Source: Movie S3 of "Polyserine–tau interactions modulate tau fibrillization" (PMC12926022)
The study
The authors ask how proteins with long serine stretches (polyserine domains), such as the nuclear speckle protein SRRM2, relate to aggregation of tau, using cultured cells and purified proteins.

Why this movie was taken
It follows tau seeds added to living HEK293T tau biosensor cells, which express the P301S microtubule-binding domain of tau tagged with CFP or YFP. Green is this cellular tau; dense bright green is aggregated tau. Magenta is SRRM2-Halo, labelled with a Janelia Fluor Halo ligand. White is the transfected seeds: sonicated fibres of purified, dye-labelled tau (legend: SRRM2 in JF646, seeds in JF549; the methods give JF549 for SRRM2). Blue is Hoechst (DNA). The legend concerns SRRM2-positive mitotic interchromatin granules, assemblies of speckle proteins. Single merged panel. Images every 10 min, stated as 16 h from just after seed transfection; the file has about 91 distinct frames and no printed clock. Scale bar 10 µm.

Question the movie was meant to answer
Where do the added seeds go relative to SRRM2 assemblies, and where and when, if at all, does cellular tau aggregate?

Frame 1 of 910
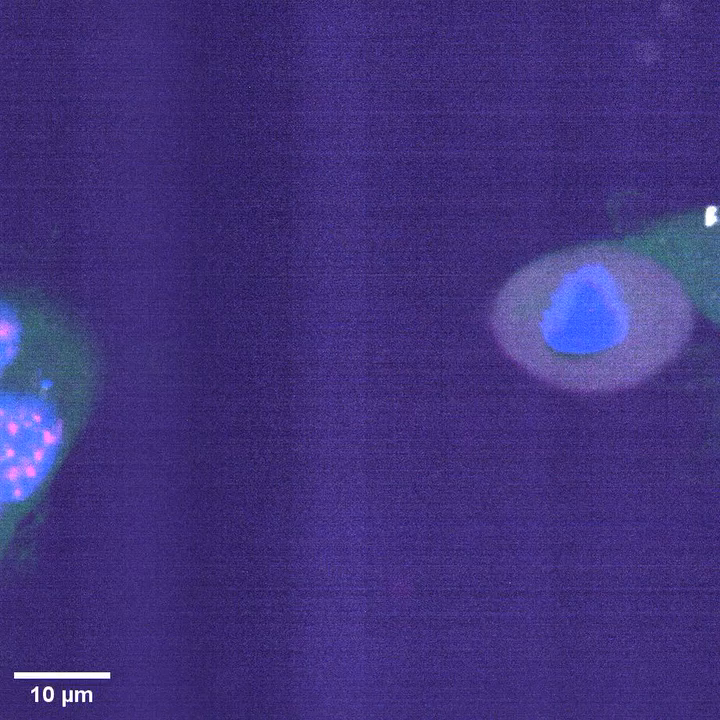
These HEK293T biosensor cells carry a soluble pool of P301S tau microtubule-binding domain, which stays diffuse until a fibre end recruits it and templates its misfolding. Sonicated tau fibres supply those ends if they reach the cytosol. SRRM2, a scaffold of nuclear speckles with long polyserine stretches, normally sits in the nucleus. In mitosis, speckles are known to disassemble when the nuclear envelope breaks down, and their proteins later collect in cytoplasmic mitotic interchromatin granules before returning to the daughter nuclei. Division could therefore bring SRRM2 assemblies and cytoplasmic seeds into the same compartment, and the experiment asks whether they meet there and whether tau aggregates at that site.

The movie opens with both states of SRRM2. In the interphase cell, SRRM2 is concentrated in many speckles within the Hoechst-stained nucleus. The rounded cell is in mitosis, probably prometaphase or metaphase: its chromatin is one compact, ragged-edged mass, and SRRM2 is spread through the cytoplasm with no distinct granules yet. Tau is dim and diffuse in all cells, with no dense aggregates. The only obvious seed cluster lies on or in the mitotic cell's neighbour; a single merged view cannot say whether it has been internalised. Seeding has not visibly begun.

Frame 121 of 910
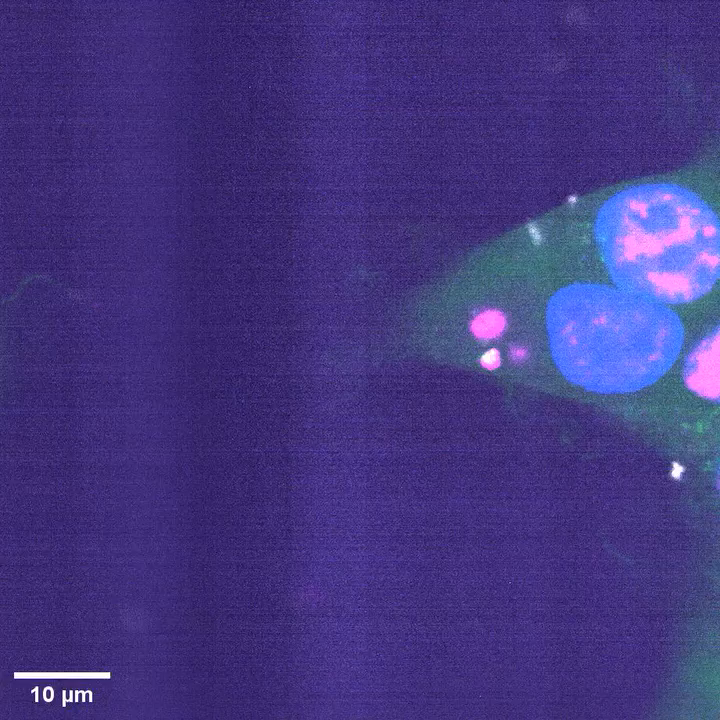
The mitotic cell has returned to interphase, but part of its SRRM2 remains outside the nucleus, where it meets seeds. By 30 min the cell blebs and spreads, the chromatin reforms one smooth nucleus, and SRRM2 begins to condense from its diffuse pool into cytoplasmic granules, which are distinct by 40 min, as expected for mitotic interchromatin granules. No cleavage into two daughters is visible; a sister may lie out of view, or the cell may have slipped out of mitosis.

By 2 h the granules are fewer and larger, probably through fusion and partial dissolution, while faint SRRM2 specks appear in the nucleus, suggesting slow re-import and speckle rebuilding. Seeds appear at the cell's tip at about 1 h. One overlaps a granule at 80 min, yet at 1 h 40 min the brightest seed lies about 2 µm from any granule, so early contact is passing. From 1 h 50 min a seed stays within or against a smaller granule, while the largest has none. That suggests capture, though a single view cannot exclude stacking in depth. Tau remains diffuse there, with no dense aggregate, so seed contact precedes any visible templating.

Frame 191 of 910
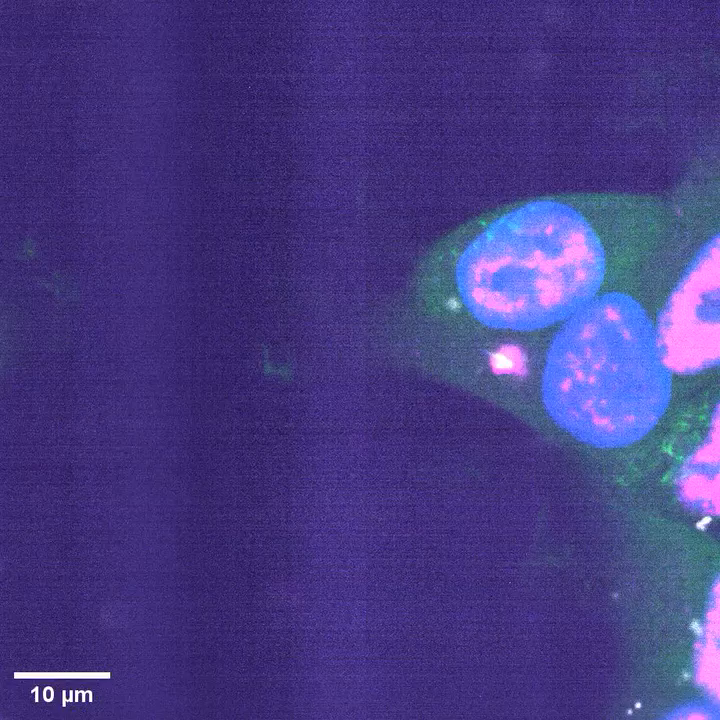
The SRRM2 granules are coalescing into one body that keeps its seed, while SRRM2 rebuilds in the nucleus. The smallest granule fades by about 2 h 20 min, and the seed-bearing granule then closes on its larger seed-free neighbour. They touch by about 2 h 30 min and are joined by about 2 h 50 min. The merged body is no larger than the big granule was, so fusion probably accompanies loss of SRRM2. Specks in the nucleus become brighter and more distinct, consistent with re-import, though new synthesis could contribute.

The seed moves with its granule throughout, making chance overlap in depth less likely and physical attachment or embedding more likely. Between 2 h 50 min and 3 h 10 min the seed-containing patch widens from about 1.6 to 2.6 µm², which may be the first templating of tau there; more seed or tau overlapping SRRM2 could look the same.

Tau also starts to assemble away from granules. In the upper cell, still in interphase with SRRM2 inside its nucleus, fine tau specks and short strands appear at the nuclear surface from about 2 h 40 min. Similar strands build up beside a nucleus in another neighbour. They are probably small early assemblies, though tau on cell structures is possible.

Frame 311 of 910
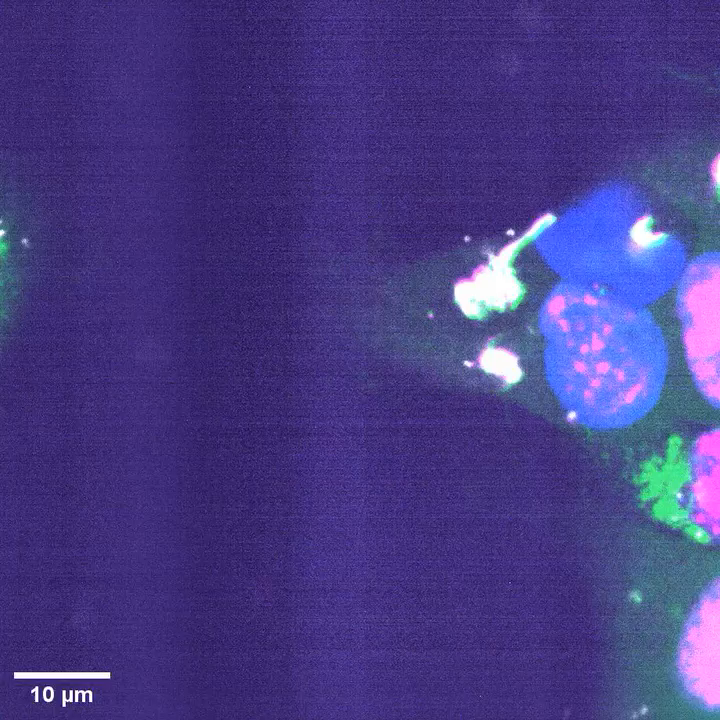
Tau aggregation is now plain, and in the upper cell it starts before mitosis. At about 3 h 20 min tau clumps brighten at two sides of its nucleus while SRRM2 is still inside. By 3 h 30 min the cell is in mitosis, dispersing SRRM2 into cytoplasm and small granules; by 3 h 40 min its chromosomes form a plate and bright tau strands lie on and beside larger granules. Mitosis therefore probably brings SRRM2 to tau already assembling, and granules may concentrate growing ends. The strands form a network by 4 h 50 min and compact by 5 h 10 min.

At about 4 h 20 min a deep furrow pinches this cell, but all visible DNA stays in one half while several granules lie in the other. The lobes flatten by 4 h 40 min with a tau strand running from the granule mass to the nucleus, so the furrow regressed or cut off an anucleate part. One large nucleus returns, poorer in diffuse tau and without SRRM2 speckles. Its SRRM2 may be trapped in aggregates or left in the other lobe, though re-import may simply be early.

In the lower cell, overlapping signal spreads over the old granule, from about 2.6 to 7 µm² by 3 h 50 min, and gains tau fringes, suggesting templating there too. That signal cannot measure seed alone. The strands beside another nucleus grow into a dense tau cluster with little SRRM2, so granules are not the only site.

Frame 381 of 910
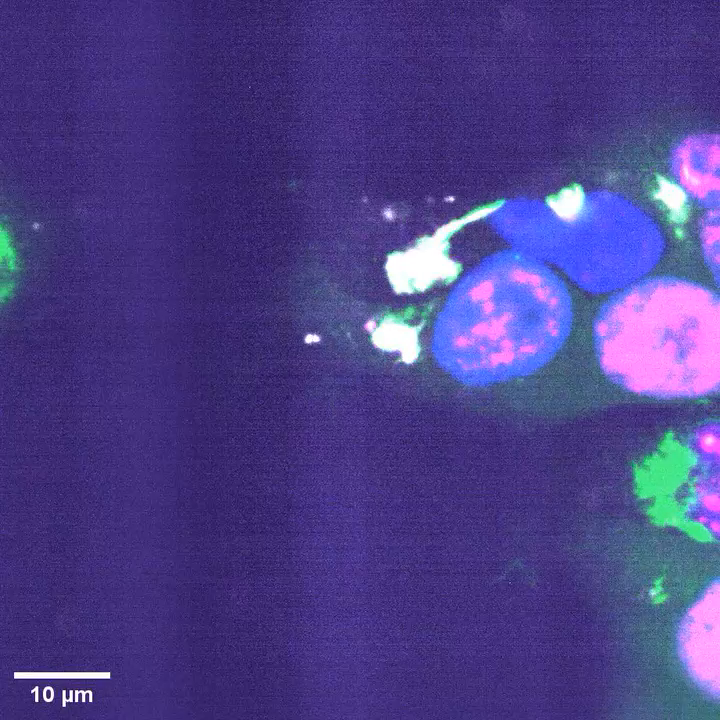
The aggregates are now persisting and consolidating, with little sign that either cell clears them. In the upper cell, the tailed SRRM2-tau mass stays together for over an hour as the cells shift, behaving more like a solid than a liquid granule. A second deposit fills in from a C shape and ends in a notch at the nuclear edge, probably pressing on the envelope. This nucleus still shows no SRRM2 speckles, although the lower cell had faint specks at a similar stage after mitosis. That fits trapping of SRRM2, but a general import defect remains possible. Diffuse tau in this nucleus keeps falling below that of the lower nucleus, as expected if aggregates consume the soluble pool.

The lower cell keeps prominent, partly merging speckles despite its cytoplasmic aggregate, so aggregation need not empty the nucleus. Fine tau specks and strands build up between that aggregate and the nucleus, probably new growth or fragments.

The SRRM2-poor tau cluster becomes denser, and its neighbour's faint spot grows into a small branched tau deposit, again without obvious SRRM2. Another neighbour, coming into view beside the upper cell, carries a compact bright core with a fringe of tau. Beside the dense cluster, only part of the nucleus is visible, with rounded speckles.

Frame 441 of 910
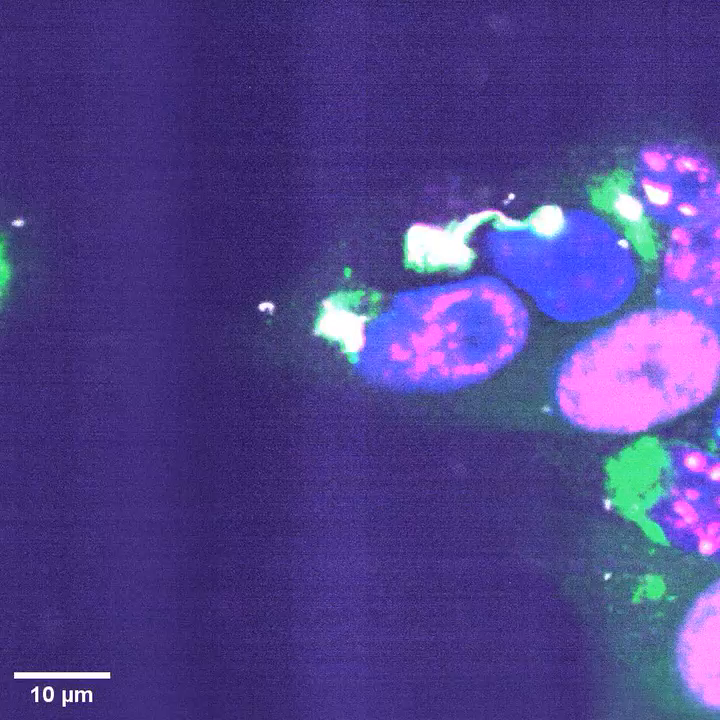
Tau aggregates keep growing as soluble tau runs down, while the upper cell begins, weakly, to restore SRRM2 to its nucleus. Diffuse tau in the lower nucleus now drops clearly and in the upper nucleus approaches a low plateau, whereas the neighbour with diffuse nuclear SRRM2, which has no aggregate, keeps its tau. Consumption by aggregates explains this cell-by-cell difference better than bleaching. Faint SRRM2 specks appear in the upper nucleus between about 6 h 50 min and 7 h 20 min, so trapping is at most partial and import is not fully blocked. They remain far weaker than the lower cell's speckles, consistent with depletion or slow recovery.

The tail of the upper aggregate bends from nearly straight into an S as its nucleus rounds up, then meets the deposit at the nuclear edge. It flexes without breaking, suggesting a cohesive fibre bundle; a single view cannot prove the two have joined.

In the next neighbour, tau spreads outward from a compact bright core, consistent with templating around an existing aggregate. By 6 h 50 min an SRRM2 speckle inside the adjacent nucleus also holds tau or seed signal, and more do by 7 h 20 min, so aggregation may have reached nuclear speckles. The small SRRM2-poor deposit also thickens.

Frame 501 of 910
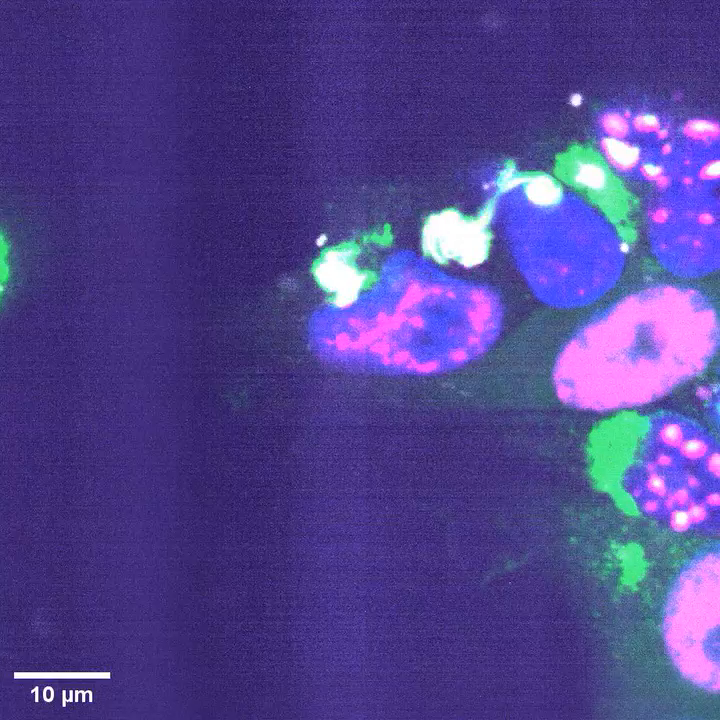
The tau aggregates keep their identity while they bend and fill in, and tau signal is now plain inside some nuclei. In the upper cell, the tail stays attached to both the main mass and the deposit at the nuclear edge as the nucleus shifts and narrows, so the two have probably joined. The S steepens into an arch, then kinks and frays at its bend by 8 h 20 min, suggesting a fibre bundle under strain. SRRM2 specks in this nucleus remain few and faint, so recovery is very slow.

The lower cell's nucleus slides beneath its aggregate and becomes concave around it, as if the stiff deposit dents the envelope. Its speckles persist, still without tau foci.

Around the neighbour's compact core, patchy tau condenses into a continuous body. Inside the nucleus beside it, and in the nucleus beside the dense cluster, most large speckles now carry bright tau or seed signal within a rim of SRRM2; a thin tau rim also outlines the latter nucleus. In other biosensor cells, tau forms first in cytoplasm, then around the nucleus, then in speckles, without added seed inside (preprint, PMC12934672). Tau in speckles is therefore the likeliest reading. Another adjoining nucleus goes from patchy SRRM2 to a few round speckles, as happens with reduced transcription elsewhere, though focal change could contribute.

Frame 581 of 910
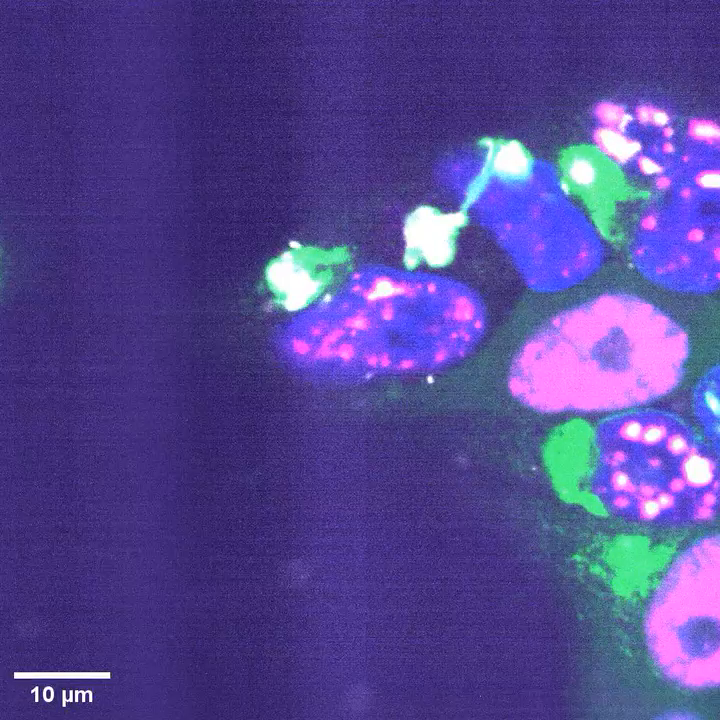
Tau deposition now reaches SRRM2 speckles inside the lower cell's nucleus. One speckle near the cytoplasmic aggregate gains a bright tau or seed focus at about 9 h, which enlarges, and several others follow by 9 h 40 min, while diffuse tau in this nucleus keeps falling. This nucleus has not divided since its aggregate formed, so new seeds probably crossed or formed within its envelope. In other biosensor cells such foci contain no added seed and arise by secondary seeding from cytosolic aggregates (preprint, PMC12934672). The nucleus largely loses its dent as it shifts from the aggregate, so that deformation was reversible, and its patchy SRRM2 resolves into rounder speckles.

The small SRRM2-poor deposit grows fastest, from about 13 to 36 µm² between 8 h 20 min and 9 h 40 min, gaining branches among scattered tau specks, probably by recruiting soluble tau and joining nearby assemblies. In the nucleus beside the dense cluster, tau-bearing speckles persist and a very bright one comes into view.

In the upper cell, the looped fibres of the SRRM2-tau mass close into a dense, lobed body. The tail straightens into a taut strand without breaking, so the fraying was not failure. A dim DNA lobe emerges beyond the strand, suggesting a nucleus bent around the fibre; a second nucleus or fragment remains possible. SRRM2 specks there are still sparse.

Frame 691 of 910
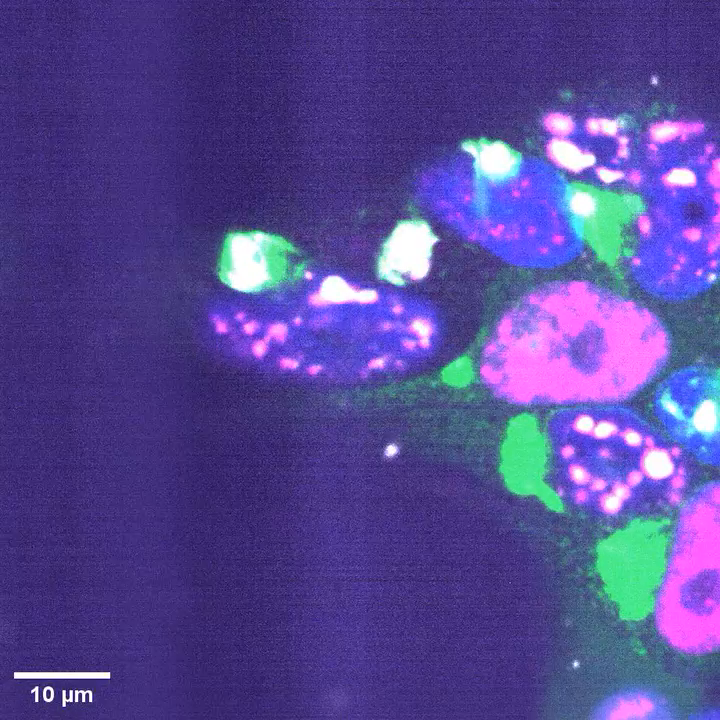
The tau aggregates now separate mechanically as well as grow, and tau spreads through nuclear speckles. In the lower nucleus, the first tau-bearing speckle swells at the envelope near the cytoplasmic aggregate, and most other speckles gain tau or seed signal, so conversion there is multifocal. Beyond the dense cluster, another nucleus comes into view with bright tau bodies in or over its DNA and little SRRM2.

In the upper cell, the taut strand loses its link to the main mass between about 9 h 50 min and 10 h 10 min; its remnant stays with the nuclear-edge deposit. Nuclear movement probably broke it or pulled it free, though part may have left focus, so the bundle was cohesive but not permanent. The DNA lobe then broadens into continuity with the main nucleus around this remnant, favouring one bent nucleus over a separate fragment. SRRM2 specks there become brighter and more numerous, so nuclear recovery proceeds while aggregates persist.

In the neighbour with diffuse nuclear SRRM2, a tiny cytoplasmic tau focus grows to about 3.7 by 3 µm without visible SRRM2 or seed at its start. Diffuse tau in that cell's nucleus, steady until about 9 h, now declines, as if feeding the focus. The branched deposit fills into a solid mass as the adjacent nucleus narrows, possibly from pressure.

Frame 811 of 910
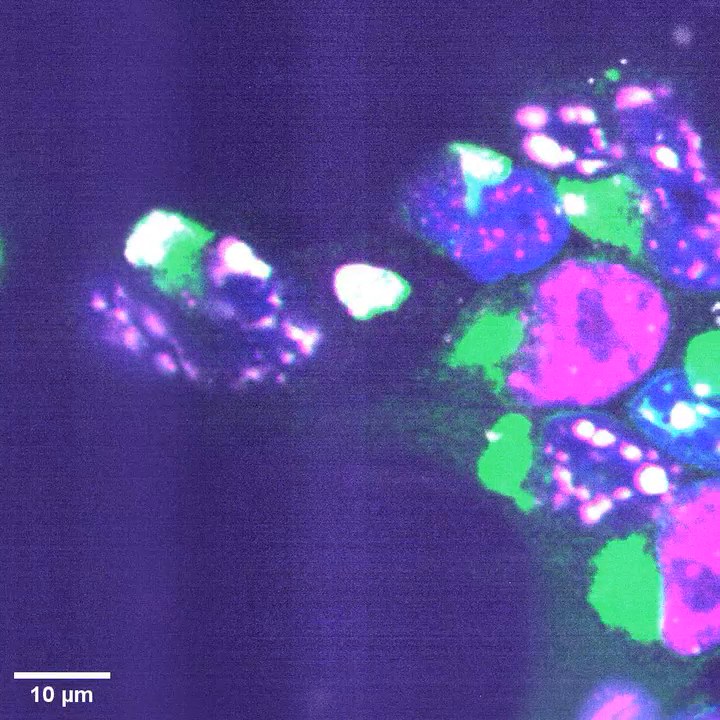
A neighbour converts its soluble tau into aggregate within two hours, and tau then appears inside its nucleus. The cytoplasmic focus in the cell with diffuse nuclear SRRM2 grows from about 9 to 36 µm², becoming about 8 µm long by 13 h 30 min. Part of that comes from a second tau focus, seen first as a haze at the SRRM2-rich edge of the nucleus at about 11 h 30 min, which brightens and joins the first by about 12 h 30 min, leaving that edge irregular. The first focus began without visible SRRM2, so SRRM2 assemblies are not needed to sustain growth, but the second arose against or within the nucleus. Meanwhile the nucleus loses most of its diffuse tau, and small tau or seed foci appear in it from about 13 h 10 min, four by 13 h 30 min. A thin tau rim outlines its envelope.

A seed-like particle meets the dense cluster at about 12 h 30 min and stays there. It arrives after that tau formed, so such overlap need not mark an initiation site.

In the lower cell, tau extends from the aggregate into a renewed dent in the nucleus. DNA staining dims and turns patchy and some speckles elongate, suggesting damage, though tilt or focus could contribute. The upper cell's detached mass compacts, while its nuclear SRRM2 specks become more numerous, continuing recovery without aggregate clearance.

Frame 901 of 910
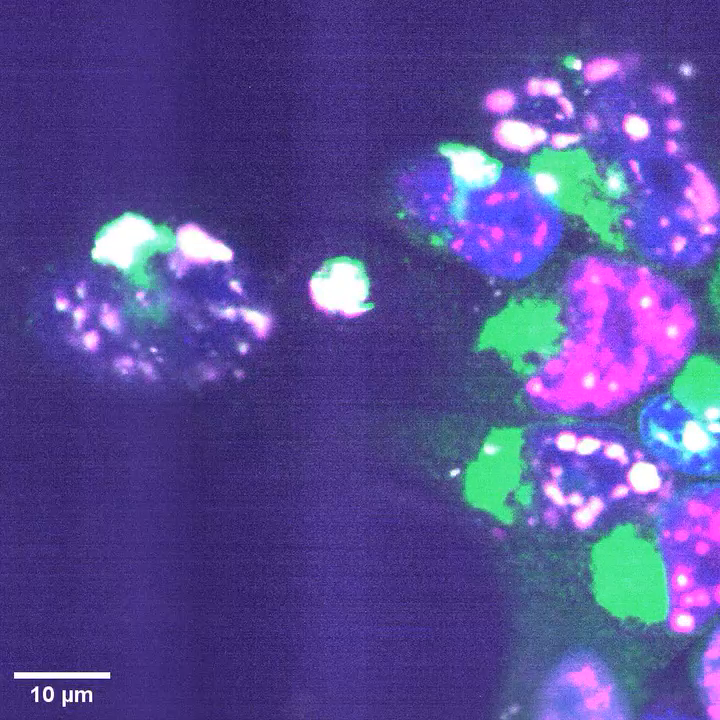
In two neighbours with dense cytoplasmic aggregates, tau foci now brighten inside SRRM2-rich nuclei. The nucleus beside the recently grown aggregate holds six or seven foci, which intensify steadily to 15 h while its diffuse tau stays at a low plateau. The nucleus beside the large smooth aggregate first shows a tau rim and then foci, which become its brightest spots. Cytoplasmic aggregate, loss of soluble tau, nuclear rim and nuclear foci thus follow in order, matching the sequence reported for other biosensor cells (preprint, PMC12934672). SRRM2 also becomes patchy from about 14 h 15 min, most clearly in the second nucleus, where it draws into rounded bodies around the foci. Tau may reorganise the speckles; lower transcription, reduced SRRM2 or focal change could contribute, and saturated SRRM2 signal hides detail in the first nucleus.

The recently grown aggregate enlarges only from about 36 to 44 µm² as its nucleus becomes deeply concave beside it, consistent with an exhausted soluble tau supply.

The upper cell's detached mass rounds up to about 6 µm, and whether it still lies inside that cell is unclear. Small tau specks appear beside its cleft nucleus, as new assemblies or fragments. In the lower cell, tau in the nuclear dent becomes fainter and elongated speckles split into puncta, perhaps through nuclear rotation. The dense cluster turns ragged, but no aggregate visibly clears.

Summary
Tau fibre ends convert soluble biosensor tau into aggregates, and mitosis brings SRRM2 into the cytoplasm, where seeds can meet it. At 0 h tau is diffuse and one cell is in mitosis with dispersed SRRM2. By 40 min its nucleus has reformed and SRRM2 has condensed into cytoplasmic granules. A seed touches a granule in passing at 80 min; from 1 h 50 min one stays with a granule, through fusion at about 2 h 50 min, and its patch then spreads. In a second cell, tau gathers at the nuclear surface from about 2 h 40 min, before that cell enters mitosis at 3 h 30 min. Tau strands lie on its granules by 3 h 40 min, form a network by 4 h 50 min and compact by 5 h 10 min. Other aggregates grow in cytoplasm without visible SRRM2. Cells with aggregates lose diffuse tau, and tau or seed foci then appear in nuclear speckles: in two neighbours by about 8 h, in the first cell from 9 h and in two more neighbours after 13 h. Aggregates bend, join, detach and compact, and none visibly clears. The second cell's nucleus slowly regains SRRM2.

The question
The movie answers this partly. A seed associates stably with a cytoplasmic SRRM2 granule (frames 121 and 191), and shared movement makes chance overlap unlikely. Tau then accumulates at granules, from about 3 h in the first cell and 3 h 40 min in the second, plainly by frame 311. This supports granules as sites of capture and growth, as reported for many SRRM2-positive aggregates (PMC9934293). They are not the only sites: perinuclear tau precedes granules in the second cell, and SRRM2-poor clusters appear by frame 311, though small seeds or granules could have started them unseen. A later site is the nuclear speckle, in cells that already hold cytoplasmic aggregates, which suggests secondary seeding (preprint, PMC12934672) more than delivery of added seed. Overlapping signals cannot be separated in a merged view, depth is unresolved, and two mitotic cells cannot show that SRRM2 causes aggregation.

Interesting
First, nuclear tau foci follow cytoplasmic aggregates, loss of diffuse nuclear tau and, in some nuclei, a thin nuclear rim, without an intervening mitosis in the first cell. Confidence is high for the order in three nuclei and moderate that the foci are tau, because brightest SRRM2 could bleed through; saturated SRRM2 speckles earlier gave no such foci. Test with separate tau, seed and SRRM2 channels and a VCP inhibitor.

Second, both mitotic cells return with one large nucleus. In the second, a deep furrow at about 4 h 20 min leaves all visible DNA on one side and several SRRM2-tau granules on the other, so tau or granules might hinder division, or the cell may have slipped. Confidence in the furrow is high, in its cause low; image membrane and histone with and without seeds or Hoechst, and measure DNA content.

Third, diffuse nuclear tau falls as each cell's aggregates grow and one aggregate's growth then slows, as if limited by supply. Companion Movie S4 also shows aggregate-bearing nuclei losing tau signal. Confidence is moderate to high for loss, moderate for limitation; measure tau mass in three dimensions while varying its expression.

